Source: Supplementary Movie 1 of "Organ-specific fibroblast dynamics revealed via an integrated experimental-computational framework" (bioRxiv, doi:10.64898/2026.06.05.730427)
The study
The authors culture primary fibroblasts from adult mouse hearts and lungs, with or without cytokine cocktails (proinflammatory, anti-inflammatory or fibrotic), compare their shape, migration, proliferation and collagen, and build a computational model of fibroblasts and collagen.

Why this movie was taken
It appears to belong to the live collagen assay, cited together as Movies 1-4. Cardiac fibroblasts from Col1-GFPtpz mice, which make GFP-tagged collagen I alpha 2 (green), are grown on gelatin-coated slides with ascorbic acid and imaged by confocal microscopy at high resolution. Nuclei were dyed with a far-red DNA probe in this assay, but only green is visible in the frames supplied. Single panel. The printed clock runs from 48 to 70 hours; with 12 frames, this suggests about 2 h per frame. The movie has no descriptive caption, so which condition it shows (untreated or one of the three cocktails) is not known. No scale is given.

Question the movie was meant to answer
How do the amount, position and arrangement of GFP-collagen signal change over time, if at all, in this culture?

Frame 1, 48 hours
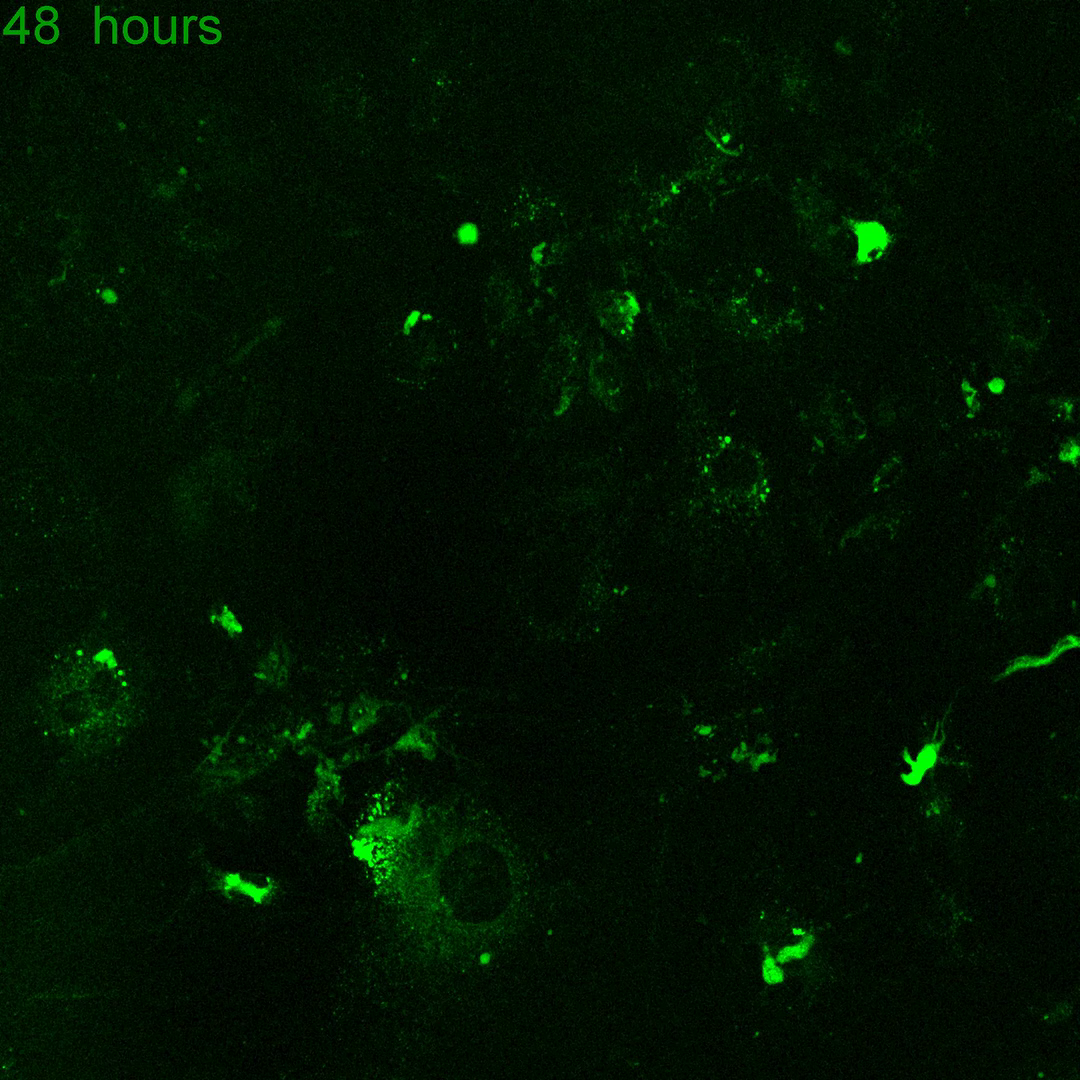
Primary mouse cardiac fibroblasts are being filmed as they make type I collagen, with GFP reporting the alpha 2 chain. In fibroblasts generally, the chains enter the ER, where ascorbate-dependent hydroxylation lets them fold into stable triple helices. Procollagen then passes through the Golgi and is secreted, and outside the cell it assembles into fibrils on a fibronectin and integrin scaffold. Cells can also pull, remodel, engulf and degrade this collagen. The tag marks both intracellular and extracellular collagen, so the movie asks whether the signal shifts from cells to matrix.

At 48 hours, much of the recognisable collagen signal still looks cell-associated. One large, strongly labelled fibroblast has diffuse cytoplasmic GFP, probably ER, around an unlabelled oval nucleus, with a dense cluster of puncta to one side. These could be Golgi and secretory carriers, or lysosomes degrading collagen. Several other cells show only puncta ringing a dark nucleus, so collagen content varies widely between cells. The thick ribbon and the clumps with fine strands may be early deposited collagen, while the compact round bodies could be aggregates, dead cells or debris. No continuous fibril network has formed, and the treatment is unknown, so this is simply the baseline.

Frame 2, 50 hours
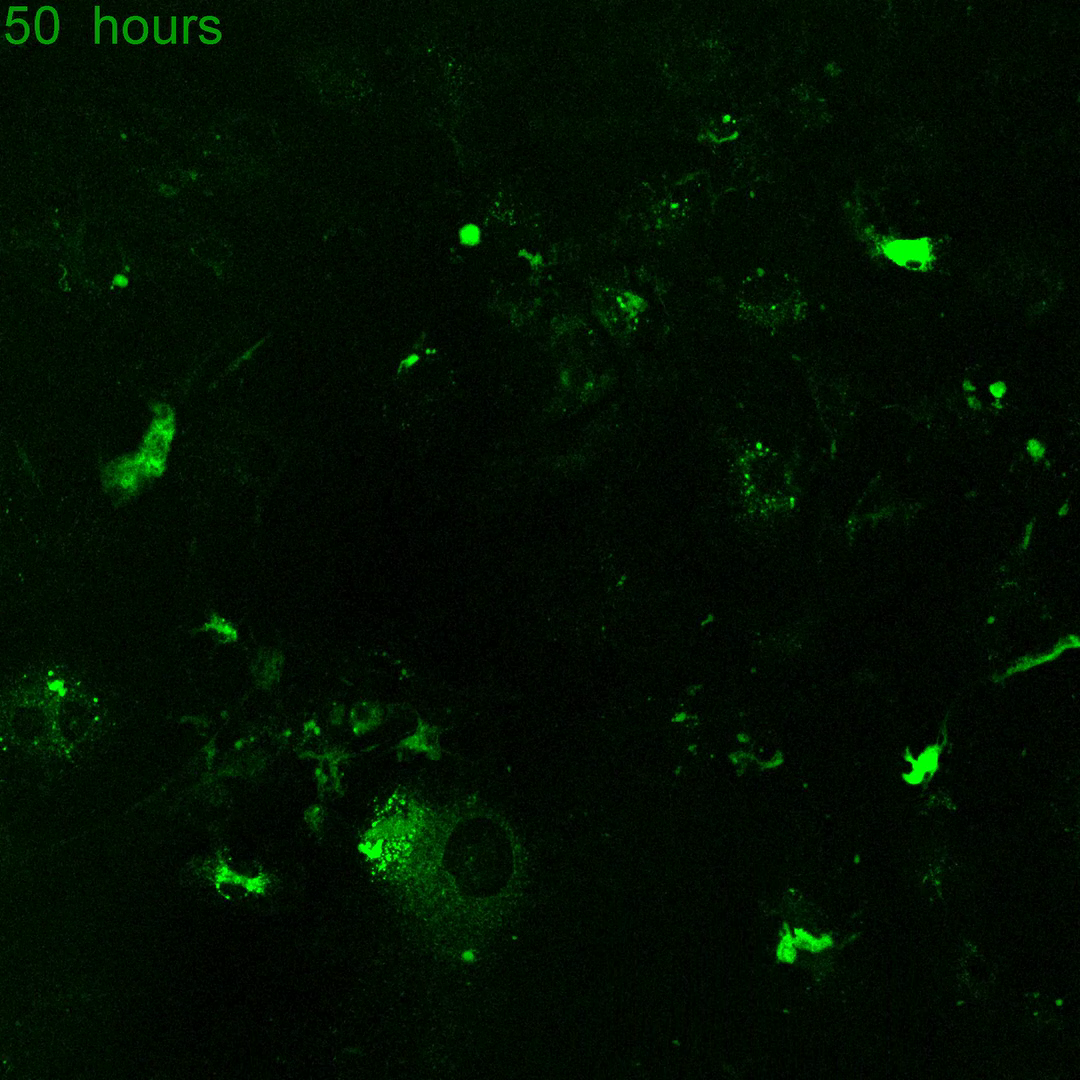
Over these two hours the fibroblasts mostly carry and rearrange the collagen they already have, with no clear build-up of fibrils. The cell with puncta ringing its nucleus shifts by a fraction of its width and keeps its ring, while the punctate cell at the left edge moves partly out of view. Puncta that travel with a cell are most likely intracellular or held at its surface. The intensely labelled body at upper right also moves and elongates, trailing fainter signal, so it is probably a collagen-rich cell or cell-held aggregate rather than fixed matrix.

By contrast, the ribbon and the clump with a fine strand barely move, as expected of anchored matrix. The large fibroblast stays put, its puncta still gathered beside the nucleus, so any secretion has not emptied that pool. A bright elongated body appears on the left where there was only faint haze; migration or a focus change is as plausible as new synthesis.

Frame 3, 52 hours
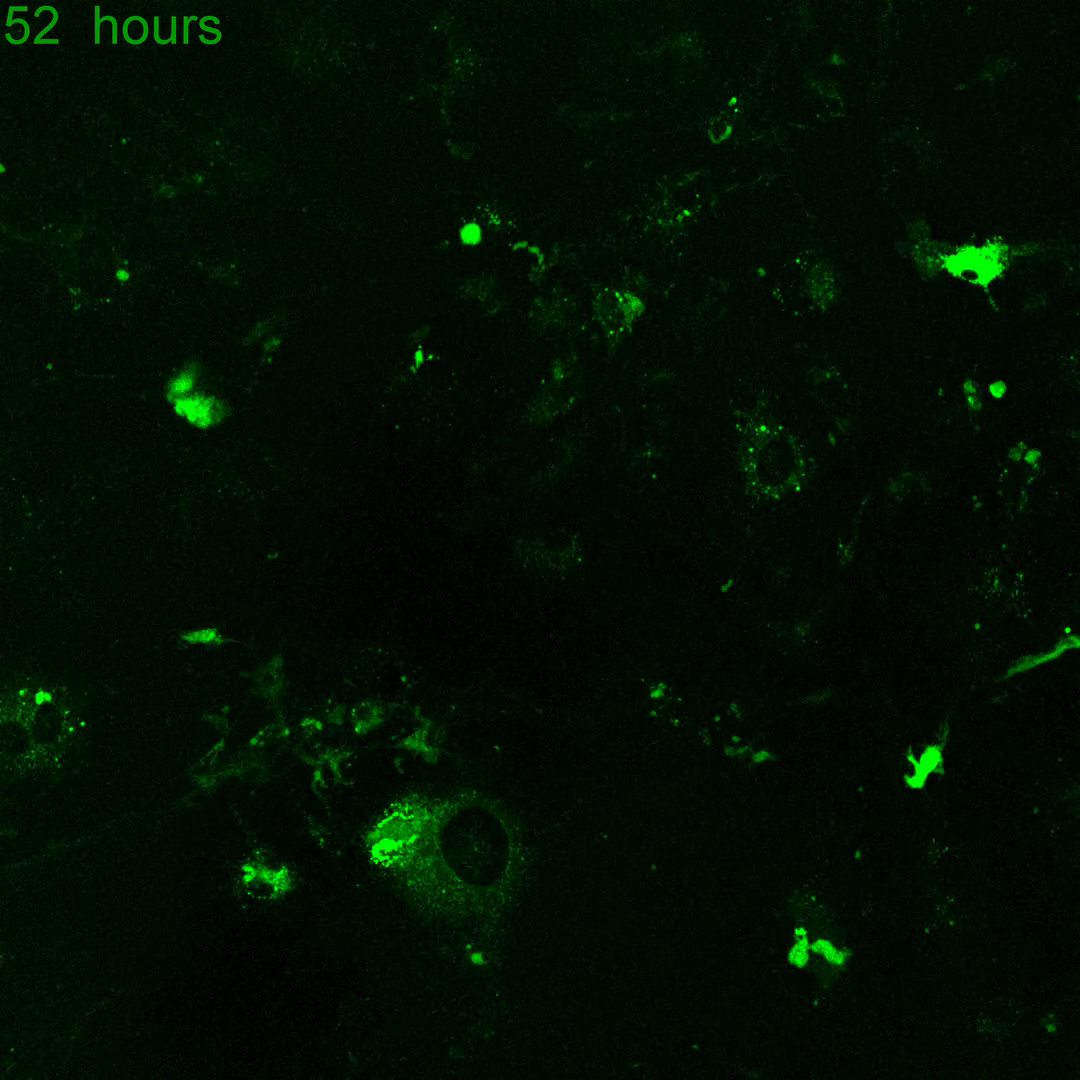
The collagen-rich cells keep moving and reshaping, while little signal is being left behind as matrix. The intensely labelled body at upper right advances again by about its own width, carrying a dark oval void that it has had since 48 hours and putting out a thin process, with a dimmer, punctate patch at its rear. That makes a migrating, collagen-loaded cell more likely than a loose aggregate, although the void is far smaller than the nuclei of neighbouring cells and could be a vacuole. The bright body on the left has probably moved and become compact, so its earlier appearance now looks more like arrival than a burst of synthesis.

In the large fibroblast, the scattered puncta now form a denser patch with curved strands beside the nucleus, flanking a smoother labelled area. This could be secretory cargo gathering in the Golgi, or lysosomes clustering; a slight focus change could also contribute. The lower-right clump keeps the two joined lobes it already had and sits in a dim haze with scattered puncta on both sides, so a faintly labelled cell is probably holding it. The ribbon and strand-bearing clump remain anchored, with no obvious growth, and no fibril network has formed.

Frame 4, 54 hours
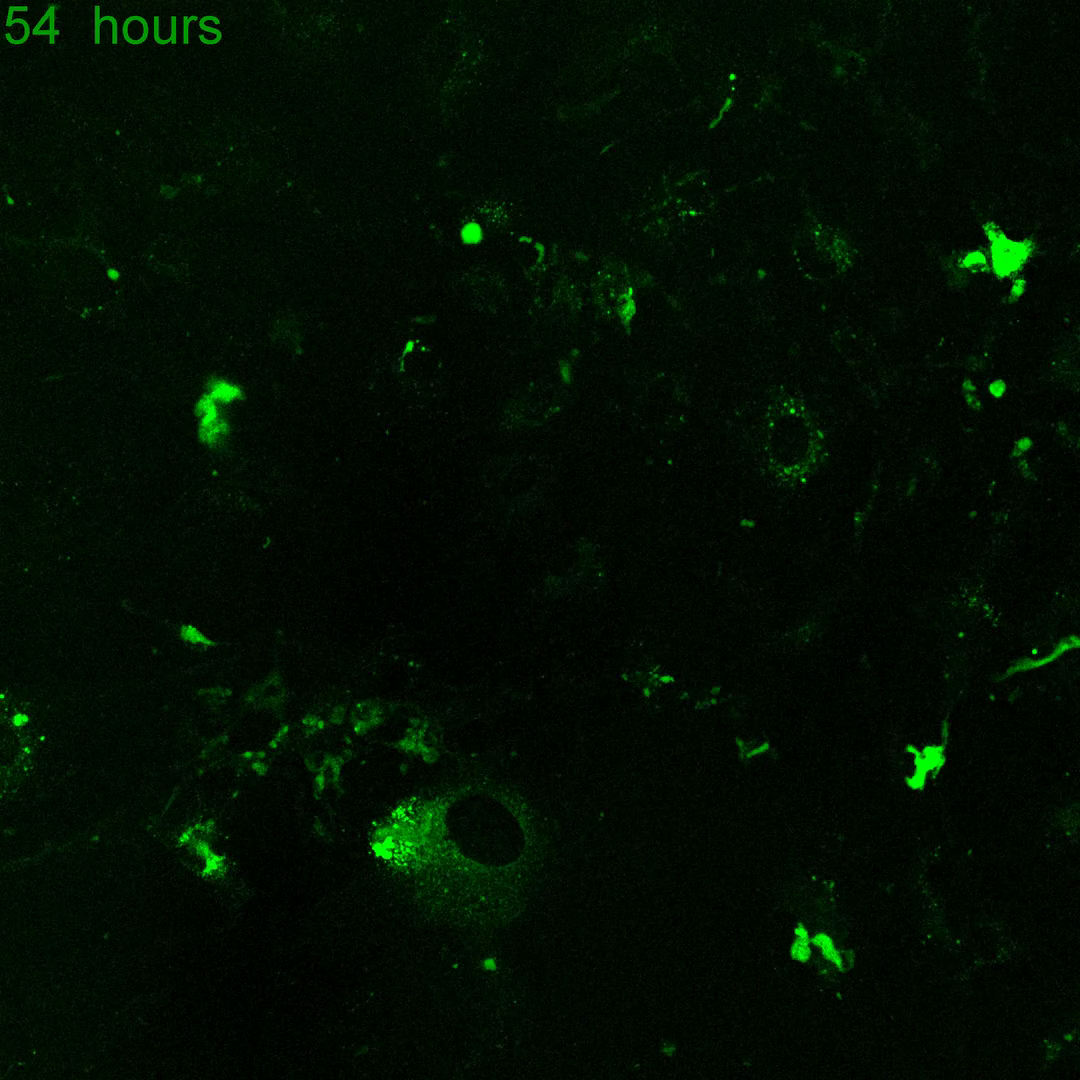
The fibroblasts are still moving and reshaping labelled collagen faster than they visibly add fixed matrix. The punctate cell beside the large fibroblast travels about its own width and stretches out, while the ring-bearing cell shifts with its puncta still around the nucleus, supporting cargo inside the cells. The intensely labelled body at upper right advances again and splits into a main mass with smaller lobes; its void is reduced to a notch in the trailing lobe. A cell retracting or shedding pieces, or one pulling an aggregate apart, would each fit.

In the large fibroblast, the nucleus tilts and the curved strands give way to granules in the same juxtanuclear area. The condensation noted at 52 hours was therefore transient or focus-dependent; the compartment persists as its membranes rearrange, whether Golgi-related or lysosomal. The nearby ragged deposits soften slightly, but focus may explain that. The ribbon and strand-bearing clump stay anchored, without clear growth.

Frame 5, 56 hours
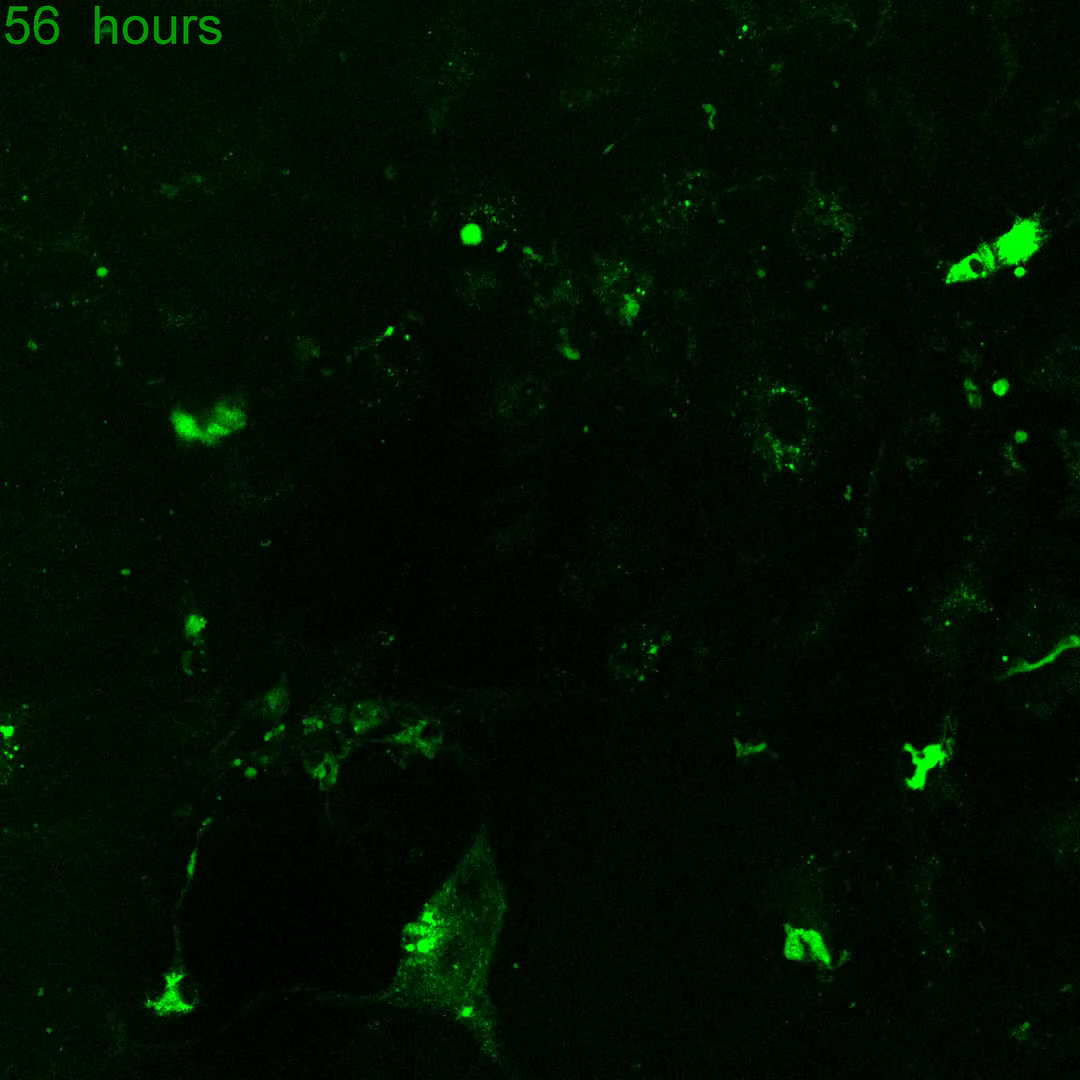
The large fibroblast has switched from staying put to moving, and takes its collagen cargo with it. It shifts away from the ragged deposits and changes from broadly spread to angular, with tapering processes, including a long faint one, as expected of a polarising, contractile cell. Its granules now form fewer, larger bodies, which favours fusing or swollen lysosomes somewhat over compact Golgi, though clustering is possible. Its nuclear void is gone, probably because the nucleus left the optical plane; the angular shape argues against mitosis.

The neighbouring punctate cell also travels far, with a thin beaded strand running back toward the deposits. This could be a retraction tail carrying cargo, or collagen drawn out by migration; if it persists once the cell moves on, matrix becomes likelier.

The deposits stay behind and look crisp again, so their earlier softening was probably focus. The ribbon and strand-bearing clump remain anchored, and no fibril network has formed.

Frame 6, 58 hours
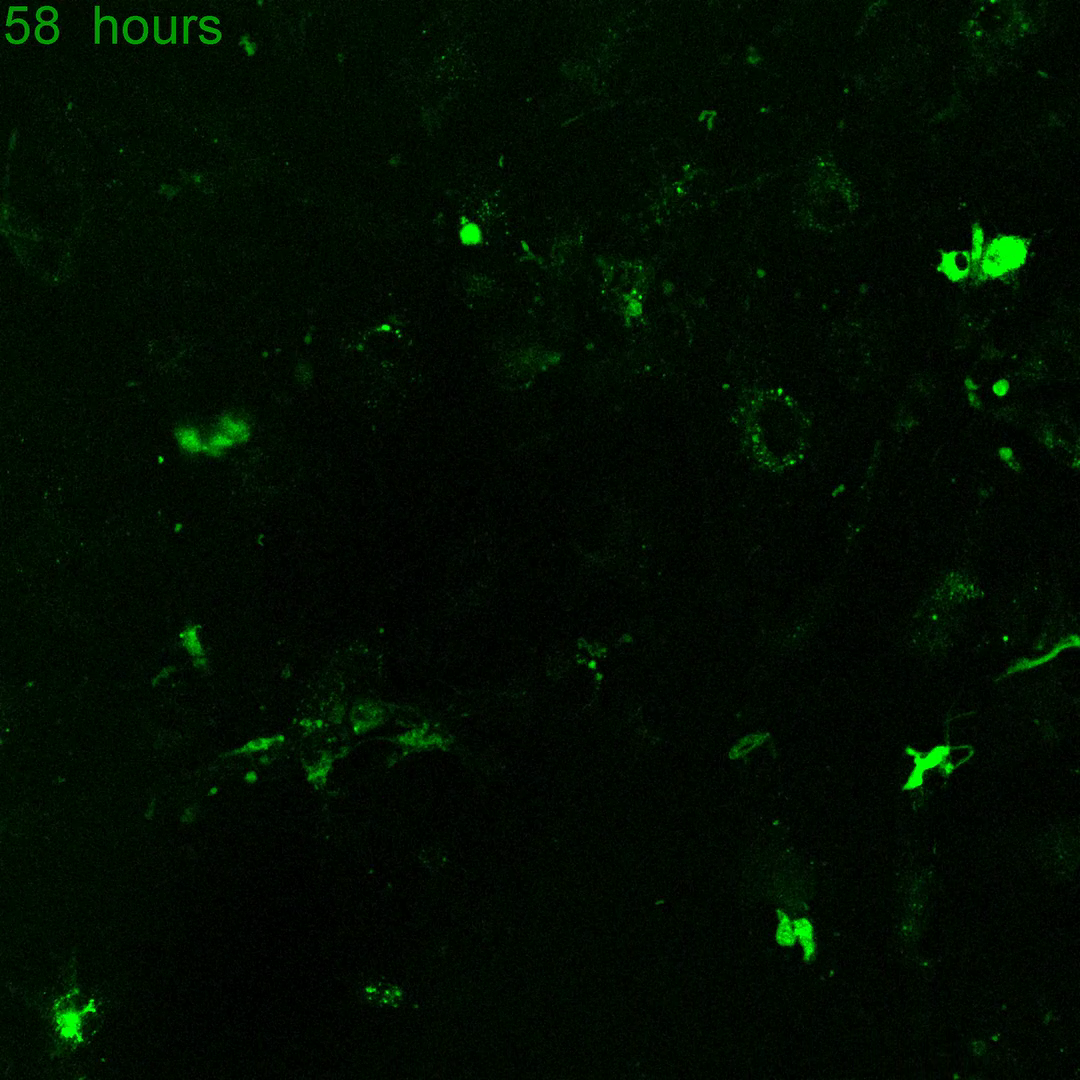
The large fibroblast has gone from view without leaving a collagen trail in its place. Only a small cluster of granules remains near its former position. The cell may have crawled past the edge, where its tapered end was pointing, or detached; the granules could be shed cargo or belong to another cell. Loss of its diffuse GFP therefore cannot be read as secretion.

The punctate cell keeps travelling away from the deposits, and the beaded strand behind it has largely disappeared. That favours a retraction tail over stable drawn-out collagen, though a few faint spots may be remnants. The ragged deposits outlast both departures, which supports deposited material, although faint puncta above them suggest another cell may be handling it. One piece is now drawn into a spindle, consistent with traction.

The ribbon stays fixed, but the anchored clump now has a looped strand, so its edges can be remodelled or come into focus. No fibril network has formed.

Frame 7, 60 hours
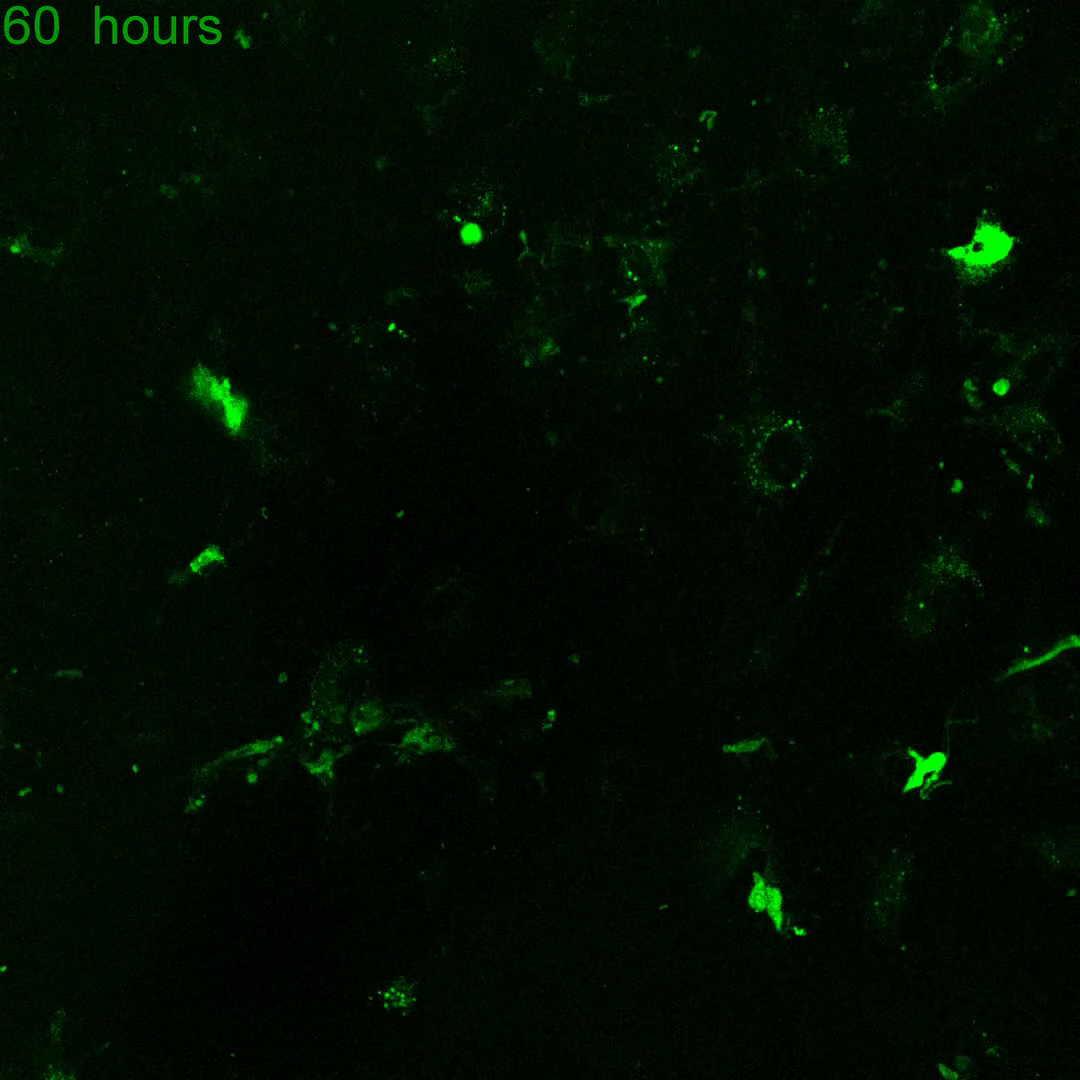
The fibroblasts go on hauling and reshaping collagen, and even some of the bright clumps now look cell-borne. The dim, punctate haze that has surrounded the two-lobed clump at lower right since the first hours had drawn to one side by 58 hours; now it leads and the clump trails behind, as expected of a faintly labelled cell that has polarised and carries its load at the rear. A small fragment lies at the clump's trailing end. It may have been shed, though the clump covered that spot before and could have hidden an older deposit.

The intensely labelled body at upper right gathers its separate lobes into one mass with a pointed end and a ragged fringe. This favours a contracting or re-spreading cell over permanent fragmentation, though an aggregate being folded remains possible. The ring-bearing cell keeps its ring, but its bright punctate signal falls by about half in these two hours; secretion, degradation or a small focus shift could each do this.

At the ragged deposits, a cell with puncta around a dark oval is now clearer, strengthening the idea that a cell is handling them. The neighbouring spindle gains a thin tail, perhaps stretched matrix. The ribbon holds its place, but the anchored clump's loop collapses into a small curl, so that loop was flexible or cell-remodelled. No fibril network has formed.

